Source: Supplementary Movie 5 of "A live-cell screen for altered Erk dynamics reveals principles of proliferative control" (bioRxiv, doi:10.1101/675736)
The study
The authors film Erk kinase activity in single living mouse skin keratinocytes in culture, and alter it with kinase inhibitors or with light.

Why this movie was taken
It is a test of the optogenetic method. Primary mouse keratinocytes in growth factor-free medium carry OptoSOS, a blue-light-sensitive tool for delivering input to Ras, upstream of Erk (not shown), a red nuclear marker, H2B-RFP (not shown), and the Erk reporter KTR-iRFP, the only channel shown, in grey. The reporter is read by its location: more in the nucleus means low Erk activity, more in the cytoplasm means high. The EGF receptor inhibitor lapatinib (2.5 µM, label "EGFRi") is added at 2 h; from 3 h, 450 nm blue light is given in 15 min pulses, marked by a blue box. Single panel, 20X confocal, stated as one image every 90 s for 15 h, although only about half the frames in the file are distinct. Timer hh:mm; scale bar 30 µm.

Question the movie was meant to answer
How does the reporter's location in each cell behave before the inhibitor, with it, and during the light pulses?

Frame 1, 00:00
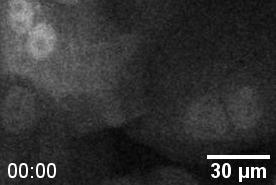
These are primary mouse keratinocytes spread as a sheet, each carrying a kinase translocation reporter (KTR) that shuttles between nucleus and cytoplasm. When Erk is quiet, the unphosphorylated reporter is imported and collects in the nucleus; when Erk is active, it phosphorylates the reporter, which favours export. Location therefore tracks the balance of Erk and opposing phosphatases over minutes. Erk is normally driven by EGF receptor through SOS, Ras, Raf and MEK. In other work, keratinocytes without added growth factor still show sporadic Erk pulses, probably sustained by ligands they release themselves. Lapatinib will test how much activity depends on the receptor; blue light will then recruit OptoSOS to the membrane to switch on Ras below that block.

At the start, before drug or light, the nuclei I can read hold more reporter than their surroundings, suggesting low Erk: two neighbouring ones at the right, a fainter one at the left edge, and probably the two compact, ring-like bodies in the broad upper-left cell. Those bodies are nucleus-sized, like their neighbours about 13 µm across, and hold roughly 1.5 times as much reporter as the cytoplasm; the dark centre could be a nucleolus. Without H2B that assignment is only probable. The upper-left cell also expresses more reporter overall, so brightness alone says little. One frame cannot show whether any cell is pulsing.

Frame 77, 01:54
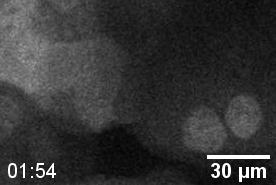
Before any inhibitor or light, these cells switch Erk on and off by themselves, and not in step across the sheet. The two right-hand nuclei hold reporter at 00:19, lose much of their contrast by 00:37, then refill from about 00:57 and stand out clearly by 01:54: one Erk pulse with a slower return. The left-edge nucleus pulses later: it is loaded until about 00:40, matches or falls just below its surroundings from about 01:00 to 01:27, and is loaded again by about 01:50. The pair at upper left stays reporter-rich until about 01:16, then blends into the cytoplasm by about 01:30 and remains so, as expected if Erk has just turned on there. Focus drift is unlikely to explain three such different time courses, because the right-hand nuclei sharpen as the upper-left ones fade.

The ring-like bodies behave as nuclei, with the dark centre probably a nucleolus that excludes reporter. Within each pair the nuclei change together, perhaps because they share a binucleate cell or because neighbours exchange ligand. Self-released EGF receptor ligands could drive these pulses; lapatinib will test that.

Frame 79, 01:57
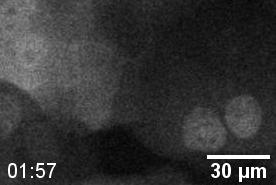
Erk activity holds steady in these cells over the last three minutes before lapatinib, with the sheet still split between states. The two right-hand nuclei stay loaded with reporter, so their Erk remains low after the earlier pulse. The nuclei of the upper-left pair still cannot be told apart from the cytoplasm around them, as expected if Erk there is still active. The left-edge nucleus remains modestly brighter than its surroundings. Small changes along the lower margin of the upper-left cell are no larger than frame-to-frame variation in focus and say nothing about Erk.

This mixed baseline decides which cells can report on the drug. The right-hand pair has little room to go lower, so for them the test is whether new pulses fail to appear. The upper-left pair should refill its nuclei if its activity depends on the EGF receptor, although a spontaneous pulse ending by itself would look the same.

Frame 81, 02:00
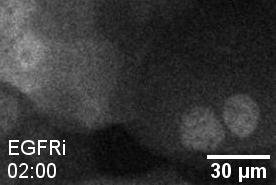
Lapatinib is now present, and both nuclei of the upper-left pair, hidden in their cytoplasm at 01:57 and 01:58, gain about 10% more reporter relative to it; the lower one stands out as a reporter-rich ring around its dark, probably nucleolar, centre, while its partner is only slightly clearer. Nuclear refilling is the direction expected if Erk falls, but the start is early for the drug: lapatinib must enter the cell and silence the receptor, Ras and Erk activity must decay, and the reporter must then be dephosphorylated and imported. A small jump of the whole field, just under 1 µm, comes one frame earlier, at 01:58, and could be handling of the dish as drug went in, which would give it a minute or more. The nuclei were still hidden after that jump, so a shifted focal plane is a poor explanation. A spontaneous pulse ending at this moment remains possible.

The right-hand nuclei remain loaded, so Erk there stays low, as before the drug.

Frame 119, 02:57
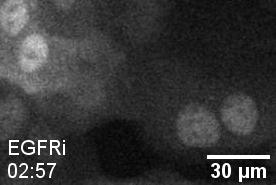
With lapatinib present, the upper-left pair loses its Erk activity and does not regain it in this interval. Both nuclei fill steadily from 02:00 and are clearly reporter-rich by 02:09, the lower one at about 1.5 times its cytoplasm; it gains a little more by about 02:28, and both stay loaded to 02:57. This is redistribution: with Erk low, phosphatases probably strip the reporter's phosphates, so import outweighs export. A smooth rise over seven to ten minutes fits a drug that shuts off EGF receptor signalling, although a spontaneous pulse ending at that moment remains possible.

The right-hand nuclei load slightly further and the left-edge nucleus stays modestly loaded. Every nucleus I can read clearly is now in the low-Erk state, unlike the mixed baseline. No new pulse appears, consistent with receptor-driven pulsing, but the right-hand pair was already quiet for an hour before the drug and its slow loading began then, so it is weak evidence. The upper-left cell's lower margin also draws back; its link to Erk is unclear.

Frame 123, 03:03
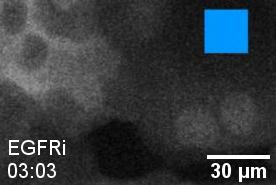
Blue light now switches Erk on across most of the sheet despite lapatinib, because OptoSOS probably activates Ras below the blocked receptor, driving Raf, MEK and Erk. The upper-left pair responds fastest: its nuclei dim slightly as the light appears at 02:58, blend into the cytoplasm by 03:00 and are darker than it by 03:01 to 03:03. The surrounding cytoplasm brightens, so reporter is being exported, not simply bleached. These nuclei empty further than in their earlier spontaneous activity, when they only blended in, suggesting stronger Erk activity.

The left-edge nucleus loses its contrast by 03:00. The right-hand pair lags, still full at 03:00, then fading by 03:03 but not yet emptied; different OptoSOS levels could explain this. These nuclei all shift the same way within about five minutes, unlike the unsynchronised pulses before, making coincidence unlikely. A small bright body cut by the upper edge does not dim; if it is a nucleus, its cell ignores the light. The responding cells thus keep a working pathway downstream, though without a known OptoSOS-free cell a light-stress response cannot be excluded.

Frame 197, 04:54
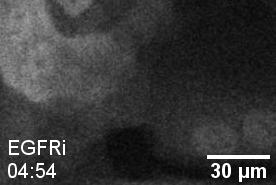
Erk now follows the light: these lapatinib-treated keratinocytes switch it on during each pulse sampled and let it fall in the dark. At 03:40 and 04:36, in light, the upper-left nuclei are darker than their cytoplasm and the right-hand pair blends in. At 03:21 and 04:54, in darkness, the right-hand nuclei are loaded again, though only to about 1.4 to 1.5 times their surroundings against 2 before the first pulse, while the upper-left ones lose their dark appearance, the lower regaining faint contrast by 04:54. At 03:58 all are still loaded with the box lit, because that pulse has just begun. At 04:16 refilling is incomplete, soon after light-off.

Once light stops, SOS probably leaves the membrane, Ras signalling decays and phosphatases let reporter re-enter nuclei. This repeated recovery rules out bleaching. A tapered, mottled body at the upper edge, probably part of a nucleus in a dim cell, stays bright in light and dark alike. If so, that cell may lack OptoSOS, which would argue against a general reaction to light. The right-hand nuclei also drift several micrometres, probably from cell movement.

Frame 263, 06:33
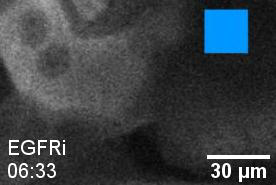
Erk keeps cycling with the blue light while the EGF receptor stays inhibited, with a lag at both edges of each pulse. At 05:10, in light, the upper-left nuclei are darker than their cytoplasm and the right-hand pair blends in. At 05:27, in darkness, the right-hand nuclei are loaded and the upper-left ones regain slight contrast. At 06:33, under 5 minutes into light, the upper-left nuclei are already emptied while the right-hand ones still hold reporter, so the right-hand cell again switches on later.

Some samples seem out of phase: nuclei are empty at 05:43 without light, yet reloaded at 06:00 with it. Light and dark alternate every 15 min, and these fall just after the changes. The reporter lags because Ras-to-Erk signalling, phosphorylation and nuclear transport take minutes. By about 06:13, at the end of a pulse, the right-hand nuclei have become slightly darker than their cytoplasm, deeper than in the first pulses.

The upper-left emptying remains as deep as before, so neither OptoSOS nor the pathway visibly tires. The upper-edge body, probably a nucleus, still ignores the light. The upper-left cell's outer edge and nuclei also shift inward, probably ordinary motility.

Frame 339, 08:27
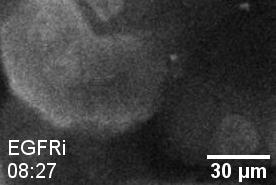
Erk stays locked to the light through three more pulses sampled, with the EGF receptor still inhibited. In light at 07:10 and 08:07, about 9 to 12 minutes into a pulse, the upper-left nuclei are as empty of reporter as before, and the right-hand nuclei are now also darker than their cytoplasm, at about 0.85 to 0.9 of it. At first they only blended in, so the response there has deepened over several pulses; accumulating OptoSOS, sensitisation or a clearer view of the cell could explain it. At 07:30 the box is lit but nuclei are not yet emptied, as expected about 2 minutes after light-on.

At 07:49, about 6 minutes after light-off, the upper-left nuclei are still slightly dark while the right-hand one is already loaded, so export reverses sooner in that cell. The upper-left ones become only faintly brighter than cytoplasm by 08:27, far less loaded than under lapatinib alone, probably because 15 minutes is too short for full reset. Bright specks at 08:27 suggest a slight focus change, but the right-hand nucleus is loaded as in the previous dark periods.

The upper-left cell also loses its extension toward the right while its rounded lower margin advances, probably by lamella remodelling; whether Ras–Erk drives this is unclear.

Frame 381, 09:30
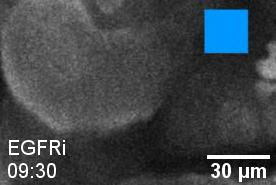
Erk completes two more light-driven cycles under lapatinib. At 08:37 and 09:09, about 9 to 11 minutes into light, the upper-left nuclei are emptied as strongly as before, and the right-hand nucleus is again darker than its cytoplasm, more clearly at 08:37. So the deeper response of that cell persists rather than being a single strong pulse.

Re-entry begins promptly: about 5 to 6 minutes after light-off, the upper-left nuclei are only slightly dark at 08:48 and at 09:19, whereas the right-hand nucleus already exceeds its cytoplasm, so its Erk or its phosphorylated reporter declines faster. By 08:58 and 09:30, with light just on, the upper-left pair is faintly reporter-rich and the right-hand nucleus is loaded.

A bright body appears at the right edge from about 09:04 and is lobed by 09:19. It could be a rounded, blebbing or dying cell, or floating debris, and its Erk state cannot be read.

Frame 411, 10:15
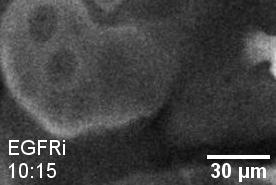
Erk completes two more light-driven cycles with the EGF receptor still blocked, and its shut-off lags the light much as its onset does. By 09:37 and 10:07, about 9 minutes into light on the inferred alternation, the upper-left nuclei are as empty as in earlier pulses and the right-hand nucleus blends in or is slightly dark. Roughly 2 minutes after light-off, at 09:45 and 10:15, the upper-left pair is still clearly dark, probably because Ras–Erk signalling must decay before phosphatases allow re-import. By 09:52 they match the cytoplasm and the right-hand nucleus is refilling; at 10:00, with light just back, it is loaded. The repeatable timing gives no sign of desensitisation after over seven hours.

The bright body at the right repeatedly pushes out and withdraws ragged lobes, so inert debris is now less likely. It is probably a living cell ruffling or blebbing, but no nucleus is resolvable and no link to Erk can be drawn.

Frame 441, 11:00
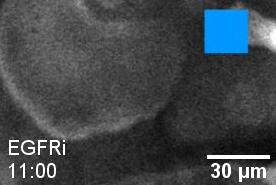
Erk runs through one and a half more light-driven cycles in these lapatinib-treated keratinocytes, with timing little changed. The upper-left nuclei, still emptied at 10:15, have refilled to match or faintly exceed their cytoplasm by 10:22, about 9 minutes into darkness, and the right-hand nucleus is loaded. At 10:30, with light barely on, little has changed. By 10:37 the upper-left pair is sharply darker than its cytoplasm, as deep as in earlier pulses, and the right-hand nucleus is darker than its own too. The pair is still empty at 10:45, just after light-off, then refilled by 10:52. At 11:00 the box is lit again, but export has not yet caught up. Reversal this regular after eight hours suggests that OptoSOS, the kinases and the opposing phosphatases all keep working.

The bright cell at the right extends and retracts branched, finger-like processes within minutes, which suits pseudopod-like protrusion better than blebbing. They appear in darkness, but the box hides that region during light, so any dependence on Erk cannot be judged.

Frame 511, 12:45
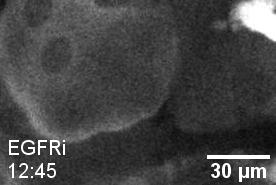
Erk keeps following the light under lapatinib. At 11:34 and 12:10, about 6 and 12 minutes into light, the upper-left nuclei are strongly emptied and the right-hand nucleus is also darker than its cytoplasm, as in the preceding pulses. The upper-left pair is nearly matched to cytoplasm at 11:18 and fully so by 11:52. By 12:27, about 14 minutes into darkness, the lower nucleus is clearly reporter-rich, at about 1.2 times its cytoplasm. That is more than in the cycles around 07:00 to 08:30, but still well short of about 1.6 under lapatinib before the first light, and loading is still rising when light returns, so 15 minutes remains too short for full reset. At 12:45, just after light-off, the pair is still empty, the same shut-off lag as before.

The bright cell at the right, ragged at 11:18, becomes more compact and saturates the image by 11:34, is smooth-edged at 11:52, then puts out short lobes at 11:57, 12:27 and 12:45. Rounding probably thickens it; division, detachment or death cannot be separated here. Both shapes occur in darkness, so light alone does not set them.

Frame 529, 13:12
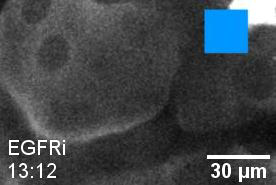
Erk completes one full off-on cycle under lapatinib, and switching on is faster than resetting. After light-off near 12:43, the upper-left nuclei go from empty at 12:45 to matching their cytoplasm at 12:49, then faintly reporter-rich at 12:54 and clearly loaded, with dark nucleoli, as light returns at 12:58. They are already darker than the cytoplasm by 13:03 and stay so to 13:12. Half of the emptying takes about 2.5 minutes of light, half of the refilling over 5 minutes of darkness. In other cells iLID, the light switch used in OptoSOS, releases its partner with a half-time of about 30 s (PMC9189677), so the slow reset probably reflects Ras-to-Erk decay, dephosphorylation and import. Loading remains below the level before the first light.

The right-hand nucleus, loaded at 12:58, is darker than its cytoplasm by 13:03, in step with the upper-left pair, so its earlier switch-on lag is gone.

The bright cell extends finger-like processes in darkness at 12:54 and smaller ones beside the box at 13:03 and 13:07, so protrusion continues in light too; its Erk state remains unreadable.

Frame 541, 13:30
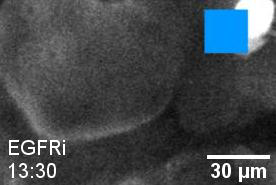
Erk switches off and then begins to rise again, so this interval resolves one full dark phase under lapatinib. After light-off near 13:13, the upper-left nuclei are still dark at 13:15, almost match their cytoplasm by 13:18 and have lost the contrast by 13:21. Most export is therefore reversed within 5 to 8 minutes, whereas net loading continues more slowly: the lower nucleus is faintly reporter-rich at 13:24 and clearly so, around its dark nucleolus, at 13:27. By 13:30, about 2 minutes into light, that contrast has already weakened, probably the first export as OptoSOS restarts Ras signalling.

The right-hand nucleus refills earlier, half-way by about 4 minutes after light-off against about 6 for the pair, and is visibly loaded by 13:18 to 13:21. Weaker peak Erk activity, faster phosphatases or faster import could explain that; its switch-on now keeps pace with the pair.

The bright cell pushes out a knob that becomes a stalked, then forked process in darkness, replaced by a broader, smoother lobe at 13:30. Similar processes persisted in light earlier, so this one coincidence does not implicate Erk.

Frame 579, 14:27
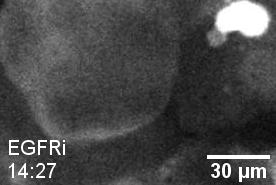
Erk completes two more light-driven cycles with the EGF receptor still blocked, and more than eleven hours of pulsing has not visibly blunted the response to light. At 13:39 and 14:07, about 11 and 9 minutes into light, the upper-left nuclei are sharply emptied and the right-hand nucleus is also darker than its cytoplasm. About 5 to 6 minutes after light-off, the lower upper-left nucleus is slightly dark at 14:18 but matched to its cytoplasm at 13:49, which places most reversal of export around that time. By 13:58, with light just back, and by 14:27, late in darkness, it is reporter-rich and the right-hand nucleus is clearly loaded. Each dark period thus returns the reporter to the nucleus, to about the same level as in the preceding cycles, though not to that seen under lapatinib before any light.

The bright cell is smooth-edged at 13:49, then carries a dimmer, rounded knob by 14:18 that persists at 14:27. This looks more bleb-like than the earlier fingers, so my preference for pseudopod-like protrusion over blebbing is weakened; stress or dying remains possible.

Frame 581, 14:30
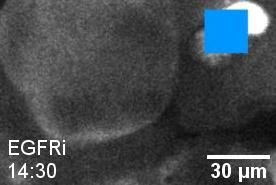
Blue light switches Erk on again with the EGF receptor still blocked, and reporter is already leaving the nuclei within about two minutes. At 14:28, with the light just on, the lower upper-left nucleus is still visibly loaded; by 14:30 it has nearly merged with its cytoplasm, though it is not yet darker than it. Retained OptoSOS-to-Ras-to-Erk signalling probably explains this, with newly phosphorylated reporter being exported. The right-hand nucleus loses about half of its contrast by 14:30, in step with the pair, unlike its delayed switch-on in the first pulses. A slight focus change could contribute, but both cells shift in the direction, and at the time, seen in earlier pulses.

The bright cell's dim knob swells or is replaced by a broader, dim lobe reaching several micrometres farther at 14:30 than at 14:28. Such fast expansion could be pressure-driven blebbing or the start of a thin, spreading lamella; the box hides its base, so this interval cannot separate them. Similar protrusions formed in darkness, so the light's return need not be the cause.

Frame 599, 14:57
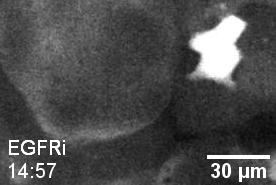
Erk completes a last on-off cycle in the lapatinib-treated keratinocytes, so light still controls it almost twelve hours after the first pulse. The lower upper-left nucleus, nearly merged with its cytoplasm at 14:30, is sharply darker by 14:34 and stays emptied at 14:43, just after light-off. It is only slightly dark by 14:48, about matched by 14:52 and somewhat reporter-rich by 14:57, near the level reached at the end of the preceding dark periods. The right-hand nucleus, also dark in the light, regains faint contrast by 14:52. As before, the slower return probably reflects signal decay, dephosphorylation and re-import.

The bright cell spreads a thin, ragged sheet during the light, extends a finger toward the upper-left cell by 14:43, then moves its thick body into the sheet as its opposite end narrows. Protrusion followed by body transfer looks more like crawling than blebbing, probably actin-driven, and makes dying less likely. Its Erk state remains unreadable, so its movement cannot be tied to Ras–Erk.

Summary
Erk phosphorylates the KTR and favours its export from the nucleus; when Erk falls, probably through phosphatase action, reporter returns. Before the drug, Erk pulsed out of step: the right-hand nuclei lost reporter by 00:37 and refilled from 00:57, the left-edge nucleus was unloaded from about 01:00 to 01:27, and the upper-left pair turned on around 01:20 to 01:30. With lapatinib from 02:00, the upper-left nuclei refilled by 02:09, and all clearly readable nuclei stayed loaded until 02:57, with no new pulses. Blue light then switched Erk on from 02:58 to 03:03, probably through OptoSOS and Ras below the blocked receptor. Erk followed 24 such pulses, 15 min on and 15 min off, until 14:57. Upper-left nuclei emptied half-way in about 2 to 3 minutes of light and fully in about 5. After light-off they stayed dark for about 2 minutes, matched the cytoplasm by about 6 to 9, and were still filling when light returned. Emptying did not weaken over almost twelve hours, but dark-phase loading reached only about 1.0 to 1.25 times cytoplasm, against about 1.6 before the first pulse.

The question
Before inhibitor, reporter location varied between cells and over time (00:19 to 01:54). With lapatinib it became nuclear and stayed so (02:09 to 02:57). During light it moved into the cytoplasm, then re-entered nuclei in darkness, with lags at both edges (02:58 to 03:03; 12:45 to 13:30; 14:28 to 14:57). Re-entry was slower than export in the upper-left cell and incomplete in 15 minutes.

The movie answers the light part clearly for the few readable cells, because many cycles repeat. It answers the drug part only partly: the right-hand pair was already quiet, one upper-left pulse could have ended by chance, and one hour is short. In another movie of the study, nuclear reporter persists in most lapatinib-treated cells for 5 h while most untreated nuclei lose it at times, which supports the drug reading. No cell is known to lack OptoSOS here, so specificity is not proved.

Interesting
A bright, mottled body at the upper edge, probably a nucleus in a dim cell, kept its reporter through light and dark for hours. It may lack OptoSOS or MEK–Erk response, and if so argues against general light stress. The constancy is sure, the identity is not. H2B and OptoSOS images of the same field would settle it.

Light emptied the upper-left nuclei further than their spontaneous pulse. The right-hand cell first only blended in and switched on about 2 to 3 minutes later; from about 06:13 its nuclei went darker than cytoplasm, and by about 12:00 the lag was gone, while it usually shut off sooner. In other cells, Erk amplitude rises with OptoSOS level (PMC9189677), so rising OptoSOS is one explanation; focus and cell thickening also affect contrast. Measuring OptoSOS level and H2B-based nuclear/cytoplasmic ratios over time would test it.

The two nuclei in each early pair changed Erk state together before the drug. They could share a binucleate cell, or neighbours could exchange ligand. A membrane marker, then ADAM17 inhibition to block ligand release (it is the main EGF receptor ligand sheddase, PMC5177948), would separate these.

A very bright cell entered from about 09:04, repeatedly remodelled its protrusions and appeared to crawl by 14:57. It could be a high-expressing keratinocyte or, as a guess, an immune cell carried over from epidermis. Keratin-14 and CD45 staining would identify it; a MEK inhibitor during tracking would test Erk dependence.

